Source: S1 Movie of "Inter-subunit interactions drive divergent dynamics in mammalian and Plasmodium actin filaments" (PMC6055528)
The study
The authors swap regions or single residues between rabbit actin and Plasmodium berghei actin 1, put these actins into parasites and mammalian cells, and examine how the cells behave. Sporozoites are the parasite stage that enters the mosquito salivary glands and is passed on by the bite.

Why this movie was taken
It is the wild-type control for the sporozoite motility assay. It shows one P. berghei (ANKA background) sporozoite on glass; whether this is the unmodified line or the wild-type actin replacement control is not stated. In the assay, sporozoites from dissected salivary glands are activated with 3% BSA in medium, spun onto an optical-bottom plate and filmed. Single panel, transmitted light (DIC), 25x objective, no fluorescent marker. 101 frames; the methods give one frame per 1.5 s, so about 150 s if that applies here. No clock or scale bar is printed, and the front and rear of the cell are not labelled.

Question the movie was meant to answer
What does a sporozoite with normal actin do on the surface over time, in position, direction, continuity and shape?

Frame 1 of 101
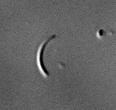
The sporozoite is a single, polarised crescent-shaped cell built to glide without cilia or a crawling front. From other work, its curvature is held by a stiff cortex, in which microtubules running back from the apical pole underlie flattened membrane sacs, the inner membrane complex. Between those sacs and the plasma membrane, anchored myosin A pushes short, dynamic actin filaments rearward. The filaments are coupled to adhesins such as TRAP, which grip the substrate, so the cell moves forward. Secretory organelles at the front supply fresh adhesin, and attachments must be released toward the rear. On glass, active salivary gland sporozoites typically circle at about 1–2 µm/s.

Filament turnover should therefore matter as much as motor force, and this wild-type cell sets the baseline against which actins with swapped residues or regions can be judged.

Here the sporozoite is intact and smoothly bent into an open arc, in focus along its length, so it is probably lying flat and attached at one or more sites. Its upper end looks thinner, but DIC shading varies with orientation, so this does not identify the apical pole. One frame cannot tell whether the cell is already gliding, or in which direction.

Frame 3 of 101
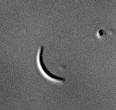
The sporozoite is already gliding, moving lengthwise along its own curve, counterclockwise as displayed. The lower end advances while the upper end vacates its position by a similar amount in each step, and the middle stays on the same track. Passive drift would carry the cell off this track, and tethering at one site would leave it pivoting. The nearby particle stays put, so the stage has not shifted.

Since sporozoites glide apical end first, the lower end is probably the front. The upper end's thinner look fades as it turns, supporting a shading effect.

The cell covers about a third of its length in two frames. Assuming a 10–12 µm cell and 1.5 s per frame, that is just over 1 µm/s, typical of active sporozoites. Matched advance of both ends suggests that rear adhesions release as fast as myosin-driven actin flow pulls the cell forward. The preserved arc fits a stiff cortex setting the path, though actin and adhesins are not visible here.

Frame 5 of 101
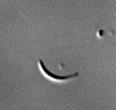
The sporozoite keeps gliding in the same direction without pausing, so its traction machinery is working continuously. The front advances by a little under a third of a cell length while the rear vacates slightly less, making this about a fifth slower than the two steps before. The front-to-rear span hardly changes, so the cell is neither stretching against a stuck rear nor bunching behind a stalled front.

The cell has turned by roughly 35°, on a path whose radius is close to the bend of its own body. That agreement strengthens the idea that the stiff cortex steers while the actin–myosin motor propels. Adhesions are probably forming at the front and releasing behind in balance, with actin filaments turning over fast enough to sustain the rearward pull. At this rate a full circle would take about 20 frames, or 30 s if the 1.5 s interval applies.

The front looks thinner and straighter, most likely DIC shading at its new orientation, although a slight lift from the glass cannot be excluded.

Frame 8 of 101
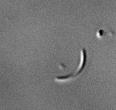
The sporozoite has glided another half body length in three frames, moving its front half onto fresh glass while its rear now lies where its middle was. Front and rear advance by nearly equal steps, without a stall or recoil, so grip and release are still balanced. In other work, sporozoites show stick-slip motion when rear adhesions hold on, and a rhomboid protease can cut TRAP-family adhesins from the surface. None is evident here, though slips shorter than a frame would be missed.

The cell turns about 65°, slightly faster than before, suggesting a circle in 16–17 frames, or roughly 25 s. Its bend barely changes, as expected if the cortex holds the shape while actin and myosin supply thrust.

The faint zone has stayed near one spot on the track while the body passed through, and the front has regained contrast. It is therefore a DIC orientation effect, making my earlier suggestion of a lifted front unlikely.

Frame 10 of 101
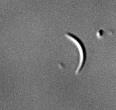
The sporozoite is gliding faster in the same direction without letting go of its circular track. It covers nearly half a body length in two frames, where the previous similar distance took three. With the same length and timing assumptions, that is roughly 1.5–1.8 µm/s, a pace that would complete a circle in 12–13 frames, or about 19 s. Gliding is therefore continuous but not constant in speed.

The first step is the longer one, about 33° against 25°, and the rear speeds up and eases with the front while the end-to-end span stays nearly constant. A snap-back of a stretched rear would shorten the cell, so faster turnover of adhesions or better-coordinated myosin pulling is more likely, though neither is visible. Path radius still matches body curvature, so changing thrust does not alter steering.

The rear tip briefly looks separated where DIC contrast vanishes, but the cell is then continuous and leaves no fragment behind.

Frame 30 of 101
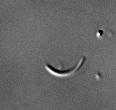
The sporozoite is in sustained circular gliding, so its actin–myosin motor and adhesions keep cycling without wearing down. Its direction is still counterclockwise. From frame 21 to 30 it completes nearly a full circle at about 35° per frame, with neither a stall nor a reversal. A circle now takes about 10 frames, or 15 s at the assumed interval, against 12–13 frames for the laps between frames 10 and 21. With a 10–12 µm cell that is about 1.7–2.1 µm/s, at the upper end of the usual range.

The path is not locked in place. Since frame 10 the circle has shifted by about a seventh of its radius while a stuck particle stays put, and both circle and crescent are about 6% tighter, with the contour length unchanged. The body still matches its path, which fits a cortex that steers but can flex slightly, or a small change in how the cell sits on the glass. A loose particle wanders nearby while the cell keeps circling, so adhesion rather than fluid flow is guiding it. The cell probably now cycles adhesions and actin filaments faster, but its pace is still uneven: steps between frames 12 and 18 range from about 17° to 43°.

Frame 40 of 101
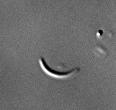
The sporozoite is still in sustained, one-way gliding, driving almost one further lap around the same circle without a stall or reversal. It turns about 330° in ten frames, averaging roughly 1.7–2 µm/s on the earlier assumptions. It moves faster over the first half, about 38° per frame, than over the second, about 29°, and the slower half includes one brief hesitation between frames 36 and 37, when it advances only about 16°. Its end-to-end span changes by only a few percent and both ends slow together, so this does not look like a rear adhesion holding and stretching the cell. A mild drop in motor force or in adhesion turnover along the whole body is more likely, though neither is visible.

The persistent counterclockwise direction suggests built-in handedness as well as curvature. In other work, sporozoites on a flat support circle mainly counterclockwise, and the asymmetric microtubule array anchored at the apical ring is the likely cause [PMC12884444]. Those structures are not resolved here. With normal actin, gliding in this cell adjusts its pace while direction and shape hold steady.

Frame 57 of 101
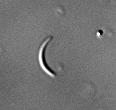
The sporozoite has regained its speed and is still circling counterclockwise without reversal, so its slow phases are reversible fluctuations rather than the start of motor fatigue. The clearest comes between frames 43 and 45, when it advances only about 13° and then 23°, perhaps 0.6–0.8 µm/s in the slower step, before jumping back to about 45° per frame. A milder slow step of about 24° follows between frames 48 and 49. It then takes roughly 35–50° steps and finishes slightly more than one lap between frames 48 and 57, so a circle takes just under nine frames, or about 13 s. On the earlier assumptions that is 2.1–2.5 µm/s, slightly above the usual range.

In the slow steps, front and rear are delayed together and the arc keeps its length, which again argues against one stuck rear adhesion. Myosin pulling or adhesion turnover probably varied along the whole contact.

The cell keeps much the same track and curvature over this stretch. In other work, gliding sporozoites leave surface protein behind; any such trail is invisible here, but repeated laps do not visibly hinder this cell. Its actin supply and adhesin delivery therefore appear sustainable.

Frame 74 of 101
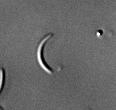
The sporozoite's lap time is still shortening: from frame 66 to 74 it completes a lap in about eight frames, or 12 s at the assumed interval, against nine frames for the lap before, with no stall or reversal. Part of this gain comes from a smaller circle. Between frames 57 and 74 the circle shifts by about a sixth of its radius and tightens by about 6%, and the crescent bends tighter with it at unchanged contour length. A stuck particle does not move, so the cell itself has changed its path, perhaps through slight flexing of the cortex or a different contact with the glass.

Steps in this lap vary from roughly 30° to nearly 70°, fastest between frames 72 and 73, yet the cell shows no lasting stretch. Thrust or adhesion turnover probably fluctuates along the whole contact, and sustained running suggests that actin filaments keep turning over. Since the cell spans about two-fifths of its track, this pace is about 2.1–2.5 µm/s for a 10–12 µm cell, with the frame interval unconfirmed.

From frame 71–72 a curved body, probably a second sporozoite, enters alongside. The part that shows advances in the sense expected for counterclockwise circling, weakly supporting a shared handedness. The first cell does not visibly respond.

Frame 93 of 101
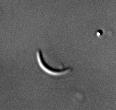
The sporozoite's motor is still working undiminished but has stopped accelerating: from frame 84 to 93 it makes just over one counterclockwise lap in nine frames, about 13 s at the assumed interval, against eight frames earlier. Steps range from roughly 30° to 55°. Front and rear speed up and slow down together, with no stall, reversal or lasting stretch, so force or adhesion turnover probably fluctuates along the whole contact rather than at one sticky rear site.

Bend and circle size have settled at their tighter values and hold while pace varies, again fitting a cortex that steers independently of thrust. The cell covers about two-fifths of its track and now glides at about 1.9–2.3 µm/s on the same assumptions.

The probable second sporozoite passes through and is gone by frame 83. Its leading tip, then its curved flank, then its tail move past in turn along the outer side of a circle centred outside the field, in the counterclockwise sense. This strengthens the case for shared handedness, although only part of one lap is seen. A round particle that came close to its tail lingers at the edge until about frame 91 and is not part of the cell.

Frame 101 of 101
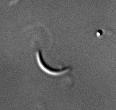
The sporozoite ends the movie with its gliding motor undiminished. It completes one counterclockwise lap in eight frames, about 12 s at the assumed interval, and returns almost exactly to its frame 93 position and shape. That is about 2.1–2.5 µm/s for a 10–12 µm cell, so the slight slowing at frame 93 was another fluctuation. Steps rise from about 30° at the start to nearly 60° between frames 97 and 98, then settle at 45–50°, without a stall, reversal or lasting stretch. A small speck just inside the track stays put as the cell glides past, again arguing against fluid carrying it.

Across the movie, this wild-type cell varies its pace but holds its direction. Its circle does not stay fixed: it has shifted by about a quarter of its original radius, so that the path now skirts the speck that once lay well inside it, and circle and crescent are both about 10% tighter at the same contour length. Sustained traction implies that actin turnover and adhesion release keep up with myosin pulling, while a slightly flexible cortex probably sets the path. It is one cell, and actin itself is unseen, so this is a behavioural baseline rather than direct evidence about filament dynamics.

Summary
The sporozoite is a polarised, crescent-shaped cell that glides without cilia or a crawling front. From other work, myosin A drives short actin filaments rearward, TRAP-family adhesins link them to the glass, and a stiff microtubule-lined cortex curves the path. None of these parts is visible here.

The cell was already gliding by frame 3 and completed about ten counterclockwise laps in 101 frames (150 s at the assumed 1.5 s interval). Laps shortened from about 14 frames (21 s) for the first and 12 for the second to 10–11 between about frames 27 and 48, then 8–9 (12–13 s) to the end. A 10–12 µm cell would have sped up from about 1.2–1.4 µm/s in the first ten frames to 2.0–2.4 µm/s over the second half.

The circle also changed. It shifted by about a quarter of its original radius and became about 10% smaller as the crescent bent tighter to match, mostly between frames 10 and 30 and between frames 57 and 70, while the contour length stayed the same. Sustained traction suggests that actin turnover and adhesion release kept pace with motor pulling.

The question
This sporozoite glides continuously around a small circle, always counterclockwise as displayed, with no visible stall, detachment or reversal. Both ends advance together along the arc in nearly every step. Pace fluctuates: the slowest step, between frames 43 and 44, still covers about a tenth of a body length, and the fastest, between frames 72 and 73, about half. The crescent persists without lasting stretch, although its bend and circle tighten.

The movie clearly answers the behavioural question for this cell. It only partly answers it for normal actin: there is one cell and no visible actin, and absolute speed depends on assumed scale and frame interval. In the paper's companion movie, a sporozoite with a chimeric actin (PbS4Oc) instead pauses for several frames at a time, so continuous running is a meaningful contrast, though again from single cells.

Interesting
1. The cell bends more tightly over time. Contour length stays within about 2%, but body and path radius fall by about 10%. The cortex may flex under traction, or attachment geometry or tilt may have changed. Confidence is high for the tightening, low for the cause. Labelled microtubules with 3D or interference reflection imaging could separate these.

2. The cell accelerates, then plateaus after about frame 48. This could be continuing activation: albumin raises sporozoite calcium, and calcium signalling promotes adhesin secretion and motility [PMC4943629]. Weaker grip is another possibility, since faster sporozoites on gels exert less traction [PMC12884444]. Confidence is high that laps shorten, low for the cause; the smaller circle contributes a little. Calcium reporters and traction force imaging, recorded from albumin addition, would test it.

3. Front and rear speed up and slow down together (correlation of step sizes about 0.94). This may reflect whole-contact changes in force or adhesion turnover rather than one sticky rear site. Confidence is moderate, since brief slips could be missed at this frame rate. Faster traction force imaging, with low-dose jasplakinolide or cytochalasin, would test it.

